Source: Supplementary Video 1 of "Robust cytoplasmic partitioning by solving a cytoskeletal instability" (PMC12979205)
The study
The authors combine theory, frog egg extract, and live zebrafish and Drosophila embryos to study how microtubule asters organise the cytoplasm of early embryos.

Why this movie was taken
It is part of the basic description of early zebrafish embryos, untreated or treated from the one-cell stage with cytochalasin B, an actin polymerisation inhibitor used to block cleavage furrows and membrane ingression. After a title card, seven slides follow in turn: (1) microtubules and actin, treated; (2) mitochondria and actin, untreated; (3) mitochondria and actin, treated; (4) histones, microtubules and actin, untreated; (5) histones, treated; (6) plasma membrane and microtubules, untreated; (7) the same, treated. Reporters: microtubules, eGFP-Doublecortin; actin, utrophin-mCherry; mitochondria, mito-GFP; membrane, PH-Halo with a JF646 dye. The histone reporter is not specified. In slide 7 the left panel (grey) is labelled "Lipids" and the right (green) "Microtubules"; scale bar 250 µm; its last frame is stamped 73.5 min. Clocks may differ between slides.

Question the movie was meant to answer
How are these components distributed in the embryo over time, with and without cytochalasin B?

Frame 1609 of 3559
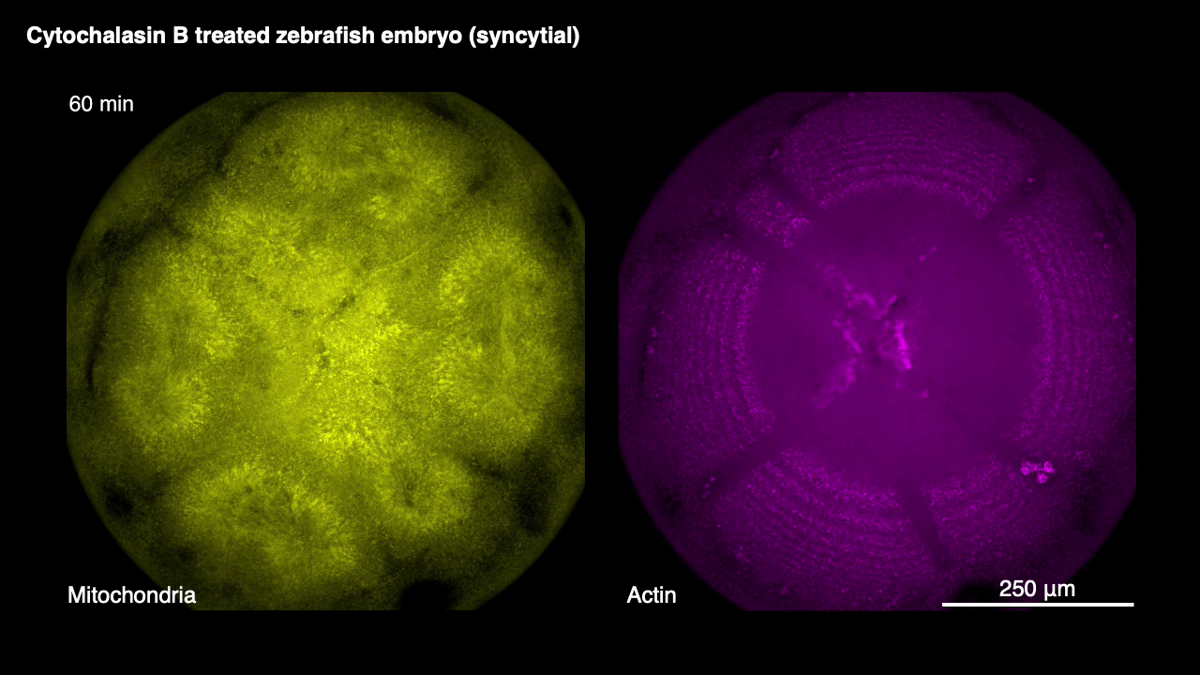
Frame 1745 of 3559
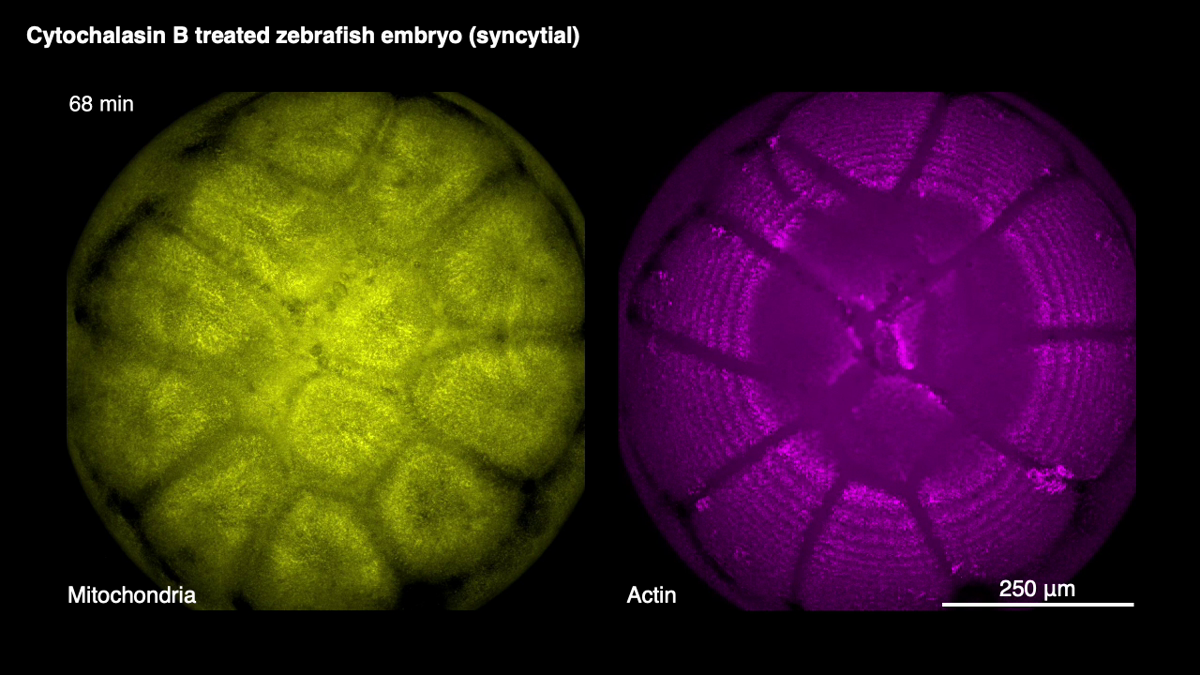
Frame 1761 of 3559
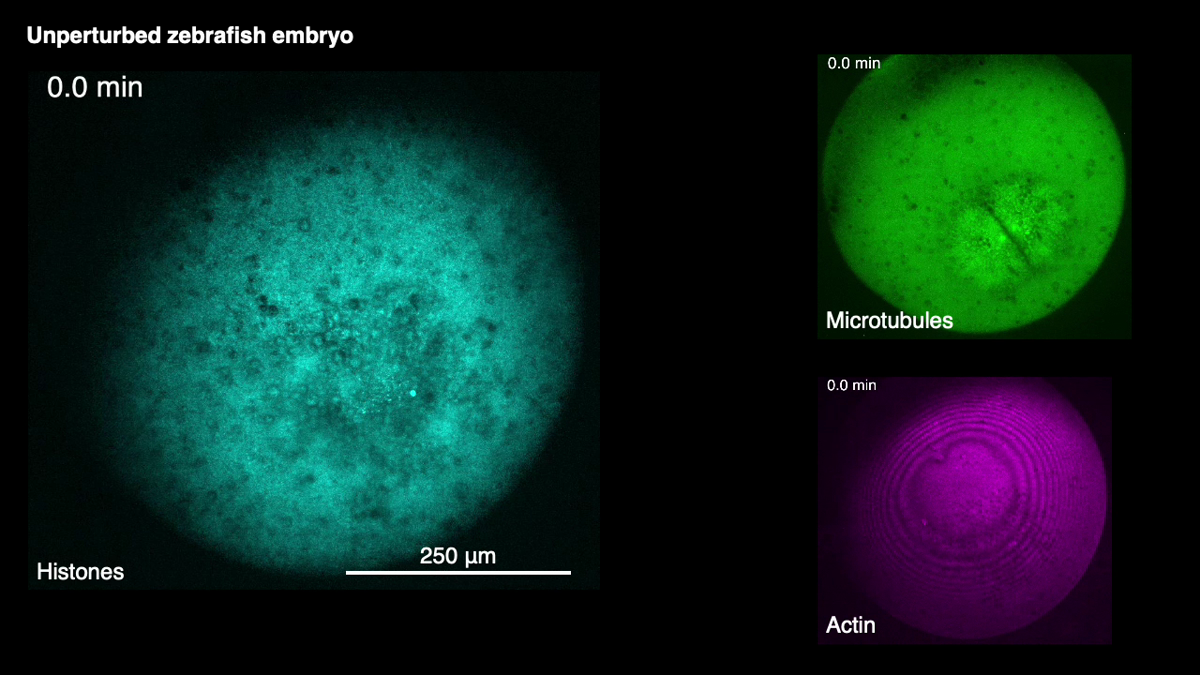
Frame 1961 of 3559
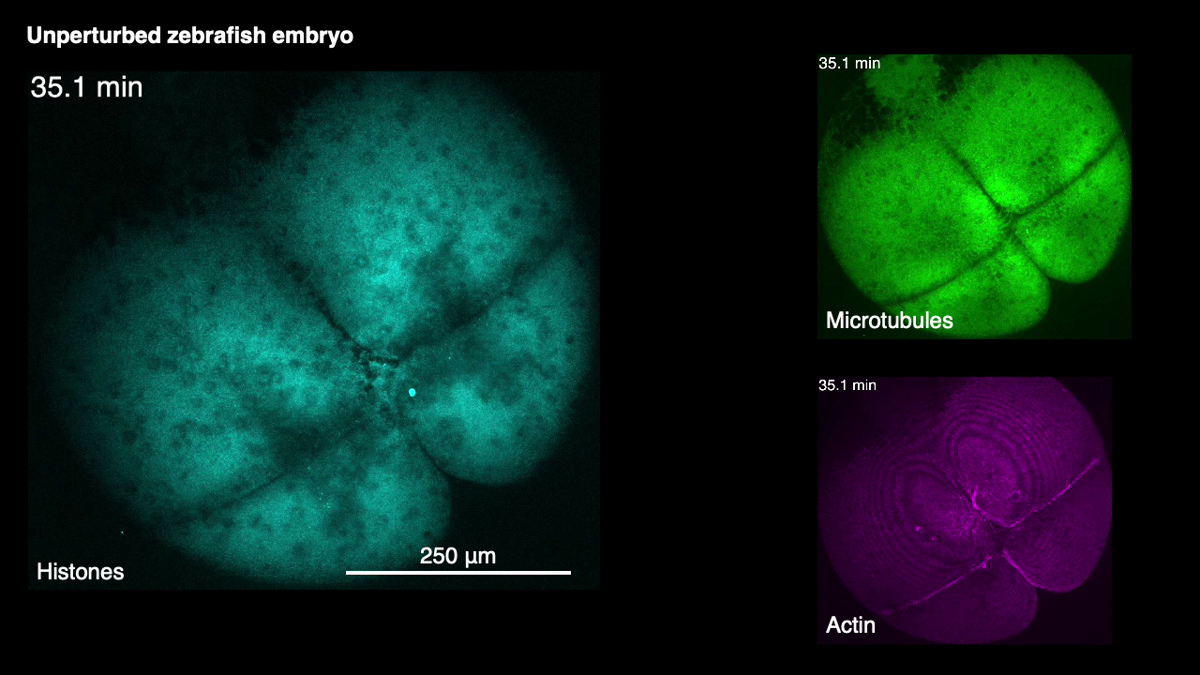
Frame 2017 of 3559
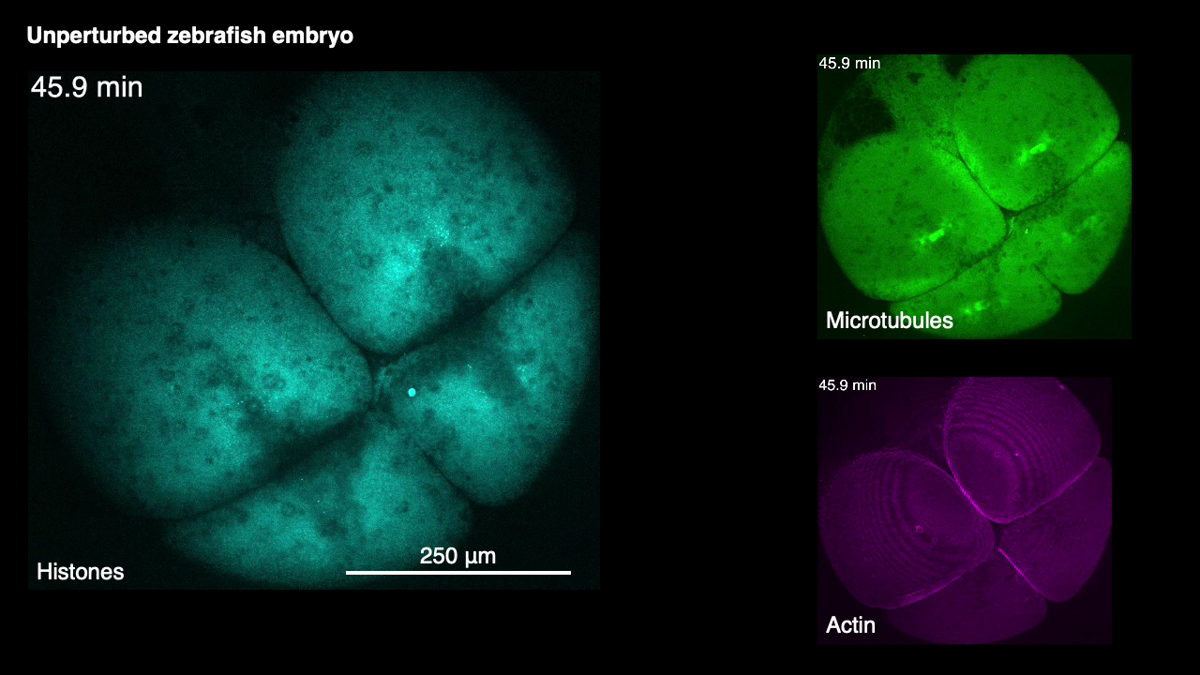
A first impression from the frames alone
Inner mitochondrial territories form small and then rejoin while marginal ones keep subdividing. Seen: at 54 min small rounded domains near the dome centre are separated from larger outer ones. At 60 min the inner region is nearly continuous, and at 68 min it is still partly joined while the margin has a neat ring of lobes. The treated histone slide also keeps a broadly continuous upper centre while its lower and lateral domains are sharp. Inference: small crowded asters may be outcompeted or merge, so partitioning without membrane could be less stable in the centre. Alternatives are a thicker dome, focal depth, or central divisions that run in depth.

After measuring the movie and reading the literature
Central mitochondrial borders fade, then partly return
In one fish embryo kept from cutting itself into cells, borders between mitochondria-rich territories near the top faded twice about 18 minutes apart and began to be redrawn each time, so the inner territories that seem to rejoin are probably between two divisions' worth of borders, although the marker that would prove this was not filmed.

A zebrafish egg treated with cytochalasin B cannot pinch into cells, yet its cytoplasm still sorts into mitochondria-rich territories separated by dark seams. The first reader saw small inner territories at 54 min run together by 60 min while the outer ones kept dividing, and wondered whether crowded asters were losing a contest.

First, what could not be tested. This slide has no DNA or spindle marker, so nuclei per territory and cell-cycle phase cannot be read from it. There is one embryo, about 35 real images, and the movie stops while borders are still being redrawn.

The pictures described are there. But the window was too narrow. A sharp four-way cross at 34-38 min had already blurred at 44-46 min and come back, with new subdivisions, by 52-54 min. The centre blurs again at 60-64 min, and in the last image one inner territory is fully outlined and another partly so.

Seam by seam, with dark granules filtered out, the first fade is seen in 4 of 4 primary seams and the return in 3 of 4. The second is weaker: 2 of 4 fade, and by 68 min one of those is just above background and the other is not. One seam stays throughout and one is out of step. So I do not claim that every border cycles. Taken over the whole inner area, however, the border score falls from 0.292 to 0.199 at 44 min, rises to 0.355 at 54, dips to 0.276 at 62 and ends at its highest, 0.378. The centre finishes more subdivided, not merged.

The spacing of about 18 min fits spindles in a treated microtubule slide, and the treated histone slide's upper centre dips and returns in step with its lower region; both are other embryos. I infer that borders blur in mitosis and are redrawn by the next asters, at about 0.75. Aster invasion fits poorly, since borders between large territories also faded and small central territories stay bounded elsewhere, but one local merger is not excluded. Depth may explain why the centre looks weaker than the margin: the actin panel samples the cap differently inside a fixed ring.

The paper shows a still of this embryo and says its mitochondria remain compartmentalised; in the text and figures I read it does not follow the borders through time. A 2026 preprint on frog extract found organelle clearing often outlasts mitosis with actin and separation collapses without it. What is left as new is small: timed fading in one embryo. A lasting central merger is not supported.

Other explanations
1. Invasion or outcompetition of small central asters. For: invasion is shown in arrested treated embryos and small oil-droplet asters were invaded; one central seam (SW) is still at null at 68 min. Against: large territories' borders faded similarly one cycle earlier; the inner area is most subdivided at 68 min; small central microtubule territories stay bounded through interphase in other treated embryos. A single local merger near SW is not excluded. About 0.1 as main cause.

2. Focus or projection depth. For: actin seams are dark outside a fixed ring and faint inside it, so the centre is probably sampled below the cortex (inference). Against as cause of the time course: stable ring and intensity. About 0.1 as main cause; likely contributes to the centre-margin difference.

3. Domains overlapping or dividing in depth. Not excluded: one view, no DNA.

4. Loss of actin makes organelle clearing less durable (preprint). Untested here; the untreated slide is too short and has a furrow in the seam.

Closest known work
Nearest outside paper opened: PMC13640693 (bioRxiv 2026, passages). Mitochondria, ER and acidic vesicles are cleared from the midplane in cycling frog extract, often stably beyond the following mitosis with actin intact; with cytochalasin D 14% of divisions succeeded versus 81%, collapse being commonest. Differs: frog extract plus medaka and frog embryos, not treated zebrafish mitochondria over successive cycles.

PMC12979205 (source, opened): same embryo; partitioning without membranes, cycle resetting of asters, invasion and compartment fusion under arrest.

PMC7759381 (abstract only): organelles co-move with asters in frog extract. PMC5511145 (abstract only): mitochondria stay with one syncytial cell in the fly blastoderm, a contrast.

Left as new: only the measured fading and partial redrawing of central mitochondrial borders in one treated zebrafish embryo. Searches; the 2019 frog-extract work on cell-like compartments was not returned and not read.

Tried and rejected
Gross focus drift, intensity loss and saturation: not seen. Plain ridge filter in slide 3: noise floor as high as seam-free frames, not used for timing. Uniform cycling of all central seams: rejected by the stricter per-seam test. NW's high late values in the first measure partly reflect dark granules, but it stays high after filtering too. Consistent centre-to-margin delay: rejected. Untreated slide as control: too short, furrow in seam. Counting nuclei per territory: cannot be run, no DNA channel. Side lead, not pursued: one small central territory in slide 7 shows no spindle at frames 3445-3463; one view could miss it.

